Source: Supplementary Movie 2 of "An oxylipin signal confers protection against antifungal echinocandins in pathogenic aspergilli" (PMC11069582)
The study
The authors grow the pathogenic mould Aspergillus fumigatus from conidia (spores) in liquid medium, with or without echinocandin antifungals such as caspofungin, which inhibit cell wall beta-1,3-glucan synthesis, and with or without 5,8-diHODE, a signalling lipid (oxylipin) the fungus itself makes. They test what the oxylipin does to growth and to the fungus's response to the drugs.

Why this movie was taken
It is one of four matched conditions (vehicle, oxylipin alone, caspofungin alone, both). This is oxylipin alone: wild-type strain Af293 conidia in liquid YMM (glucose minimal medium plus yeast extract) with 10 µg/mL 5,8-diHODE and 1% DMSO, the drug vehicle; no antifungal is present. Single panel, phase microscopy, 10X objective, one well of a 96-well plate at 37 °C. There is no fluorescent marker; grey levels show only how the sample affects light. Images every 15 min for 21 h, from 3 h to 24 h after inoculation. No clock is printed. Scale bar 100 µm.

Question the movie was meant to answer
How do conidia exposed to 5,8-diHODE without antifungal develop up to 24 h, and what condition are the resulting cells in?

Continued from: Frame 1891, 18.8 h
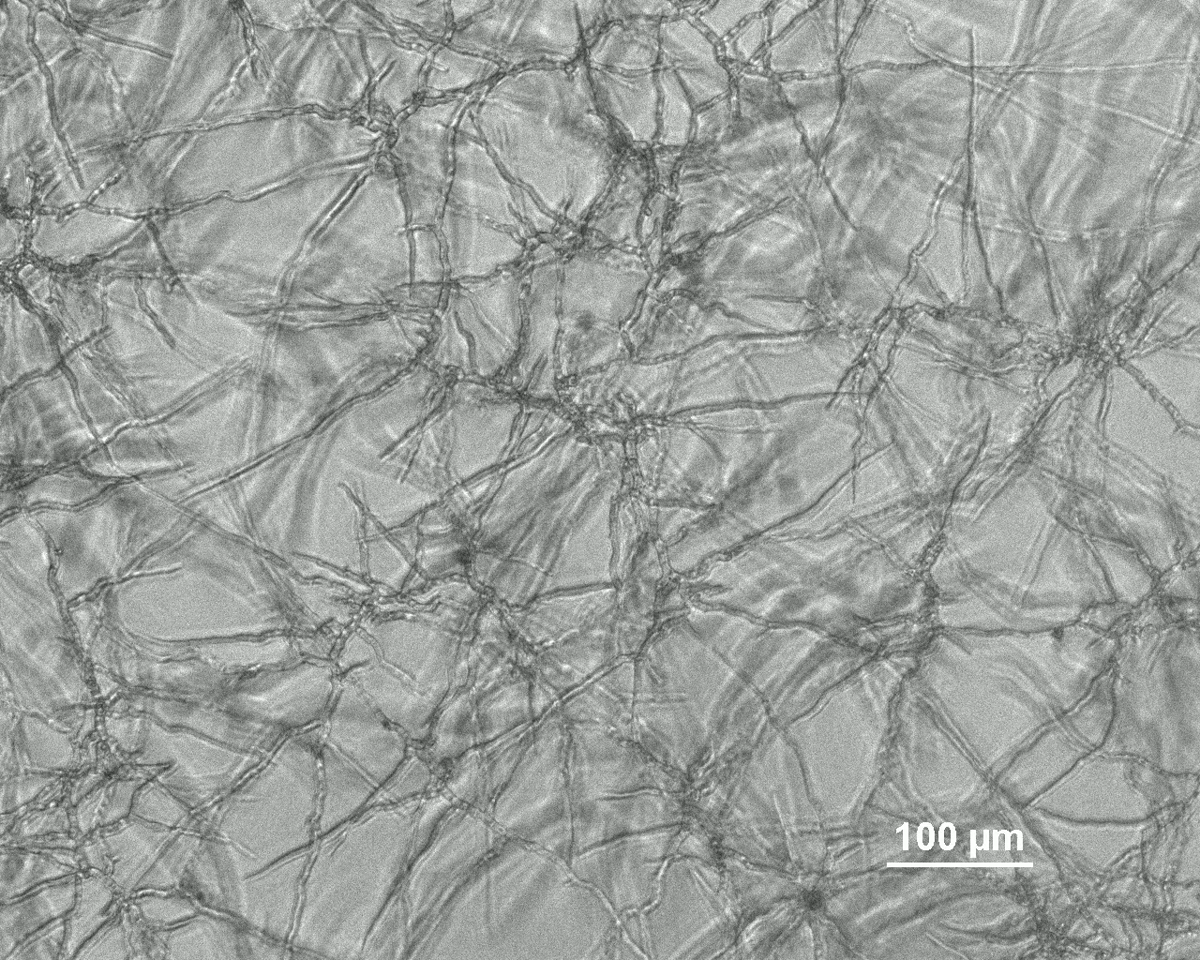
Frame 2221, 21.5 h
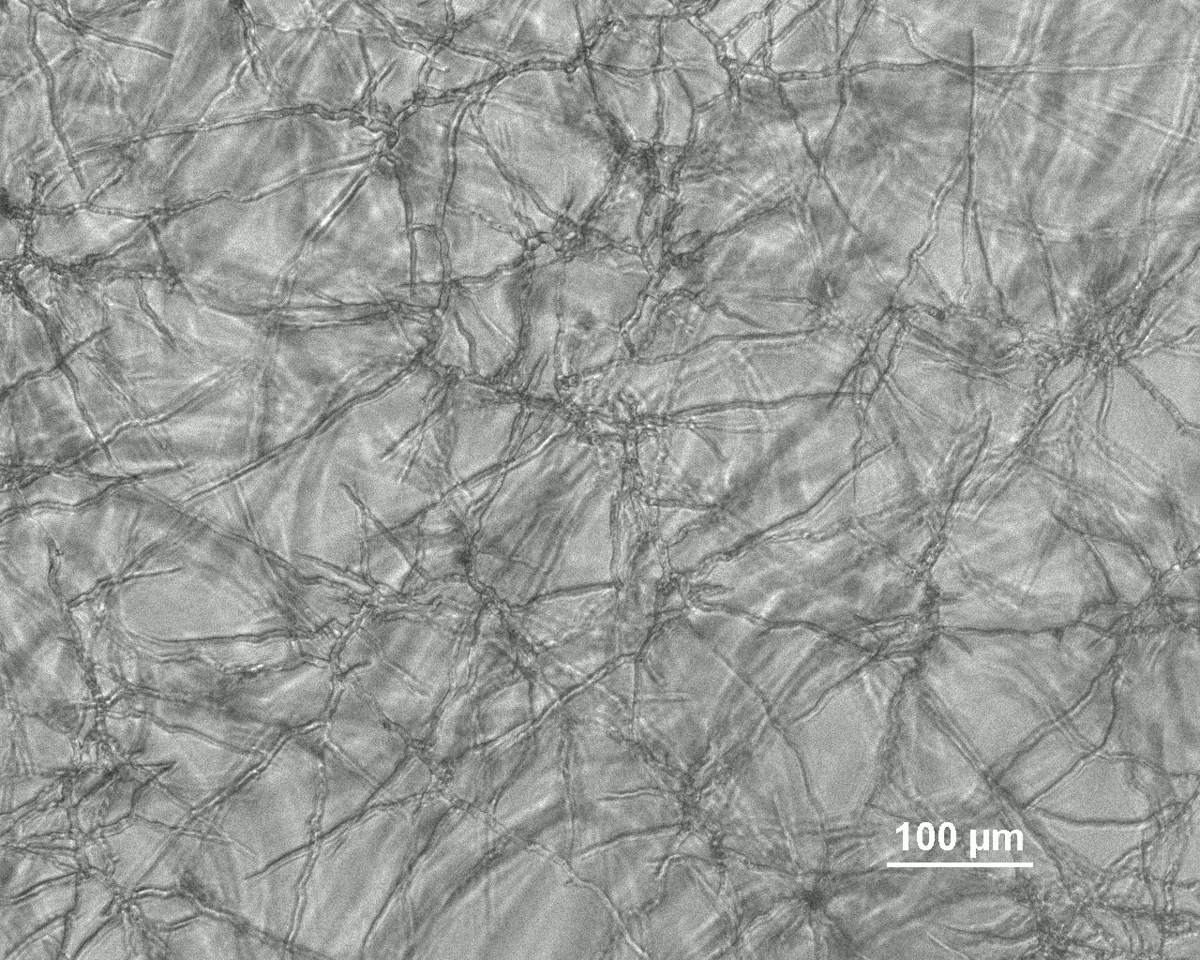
The floor layer of the mycelium has essentially stopped extending, while growth probably continues in the liquid above. The straight leading hypha that stalled earlier keeps its tip in place for the whole 2.7 h, enough time for about 150 µm at its earlier speed, and the short side branches near the old cores also stay put. Meanwhile, broad blurred hyphae and mottled shadow gradually thicken over the remaining gaps, though some of this could be the overhead mat shifting.

That the arrest spans separate colonies favours a shared local limit over competition within one hypha. Floor hyphae in the vehicle well stop as well, so the arrest does not require added oxylipin. In other work, submerged *A. fumigatus* biofilms form steep oxygen gradients, with under 5% oxygen where most of the biomass lies (PMC9040767); oxygen or nutrient shortage is likely here, but neither is measured.

Floor hyphae hold their outlines, with no visible bursting or collapse, so arrest rather than lysis fits best. Softer contrast comes at least partly from overlying growth, and phase images cannot establish viability.

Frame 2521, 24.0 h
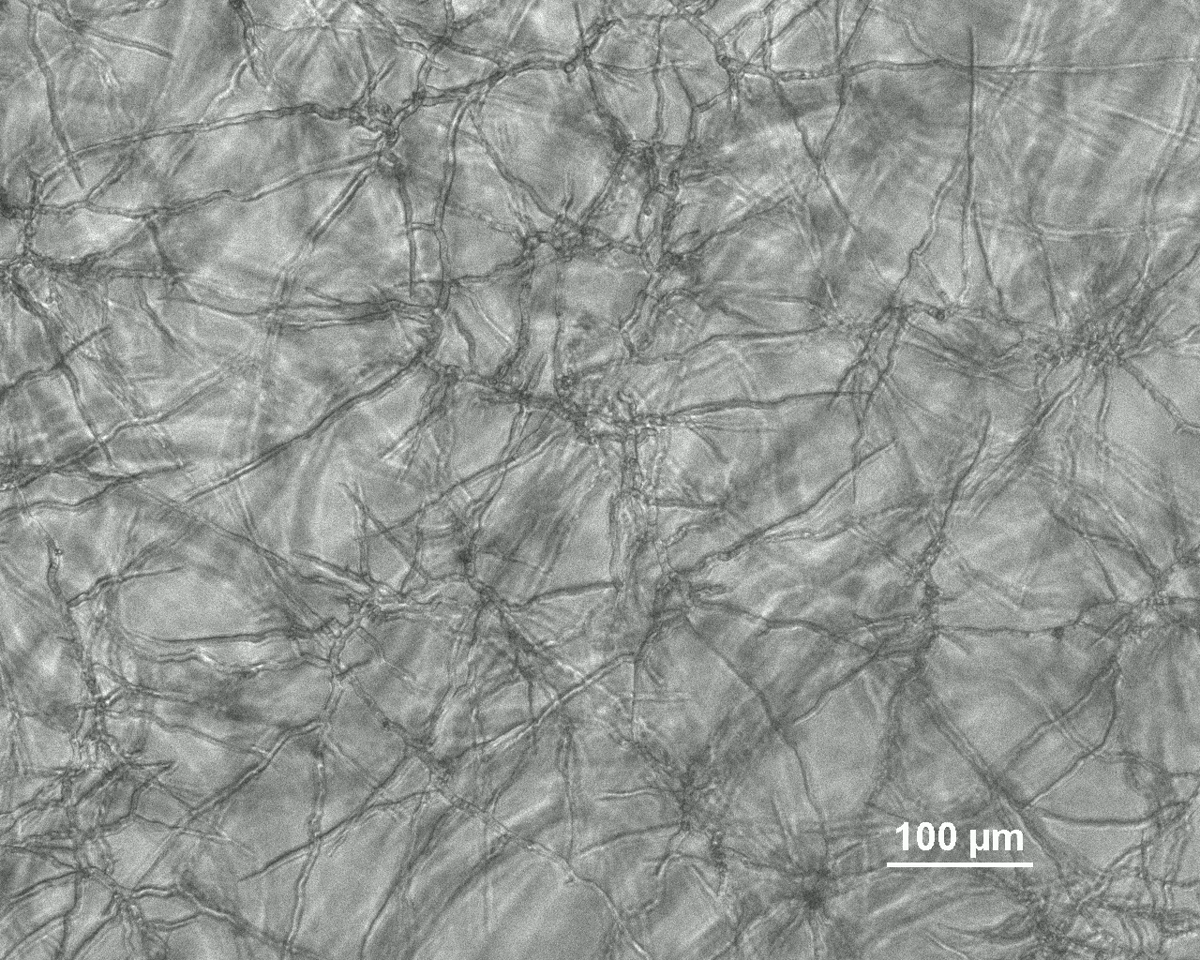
The floor mycelium remains arrested to the end, its framework unchanged while overlying growth probably continues slowly. The straight leading hypha gains no resolvable length in 2.5 h, and the short branches around the old cores keep their tips in place. The whole field goes on darkening at about the same slow pace as in the preceding hours, so the mat above is probably still gaining mass, or settling. The persistent arrest fits a lasting limit such as low oxygen, spent nutrients or crowding better than a brief pause, though none is measured.

Floor hyphae still hold continuous outlines, with no visible burst tips, spilled contents or collapsed segments. Fine contrast softens to a similar extent in the vehicle well, so overlying growth is the likely cause, but vacuolation or ageing cannot be excluded.

Across the movie, conidia in 5,8-diHODE swelled, polarised, branched densely and built a structurally intact mycelium, so the oxylipin alone neither blocked development nor caused visible lysis. In the caspofungin-only well, emptied segments turn pale and contents spill at tips, so such lysis would be recognisable here in sharply focused hyphae. The vehicle field passes the same stages about 0.5-1 h sooner without clearly fewer forks; one field each cannot prove or exclude an oxylipin effect. Whether these cells are alive needs a viability test.

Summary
*Aspergillus fumigatus* conidia germinate by leaving dormancy, swelling evenly, then directing wall synthesis and turgor-driven expansion to a tip. The tip extends as a hypha, and new polarity sites along older walls form branches. With 5,8-diHODE alone, isolated spores at 3 h became larger round cells by 5.8 h. The first turned lopsided near 7 h, and about three quarters carried a germ tube by 8.5 h. By 11.2 h many extended from both ends, with the longest near 80 µm. Lateral branching spread from about 11.7 h, making small mycelia by 14 h, with individual tips advancing at 30-40 µm/h. Leading tips rose to about 60-70 µm/h after 15.3 h as colonies overlapped, and out-of-focus hyphae, probably rising into the medium, covered much of the field by 18.8 h. Followed floor tips slowed between about 16.5 and 17.5 h, and those that stayed in view had stopped by about 19 h and remained arrested to 24 h while overlying growth slowly darkened the field. Oxygen or nutrient shortage is a likely cause, but neither was measured.

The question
Conidia exposed to 5,8-diHODE without antifungal complete the whole course to a dense, branched mycelium: swelling (5.8 h), germ tubes (8.5 h), branched colonies (14.0 h) and an overlapping network (18.8-24.0 h). At 24 h, floor hyphae hold continuous outlines, with no visible burst tips, spilled contents or collapse, so the cells look structurally intact, though no longer extending on the floor. The caspofungin-only well shows pale, emptied segments and spilled tips at this magnification, so their absence here is informative. The movie answers the developmental part clearly and the condition part only partly. Phase contrast at 10X cannot establish viability or exclude vacuolation or small leaks, and overlying hyphae hide late detail. The vehicle field follows the same course about 0.5-1 h sooner, with a similar density of forks at equal hyphal length by rough tracing. Any effect of the oxylipin alone on timing or branching is therefore modest at most in these fields, and one field per condition cannot prove or exclude one. In other work 5,8-diHODE increased branching and stunted tips (PMC7557911).

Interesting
First, floor tips in separate colonies stop while overlying hyphae persist, suggesting a shared local limit such as hypoxia. Floor tips in the vehicle well also stop, so the oxylipin is not required. Submerged biofilms of this fungus form steep oxygen gradients (PMC9040767). I am confident of the arrest in the tips followed, but unsure of its cause. Oxygen sensors, a hypoxia reporter, or medium exchange with and without added oxygen would test it.

Second, leading tips in different parts of the field speed up together near 15.3 h, from about 40 to 60-70 µm/h, and most slow within two hours. Growing vesicle supply from longer hyphae, followed by shared depletion, would fit. I am fairly confident of the speeds, from three tips, but not of the mechanism. Tracking many tips at shorter intervals, with fresh medium supplied at 16 h, would test whether the slowing is reversible.

Third, early tubes wander, whereas many later leading hyphae run straighter. Tip steering may stabilise as vesicle supply and speed rise. I am moderately sure of the pattern, but not of the mechanism or any oxylipin role. Tip curvature against speed in vehicle and oxylipin movies, with a labelled Spitzenkörper (the tip's vesicle cluster), would test it.

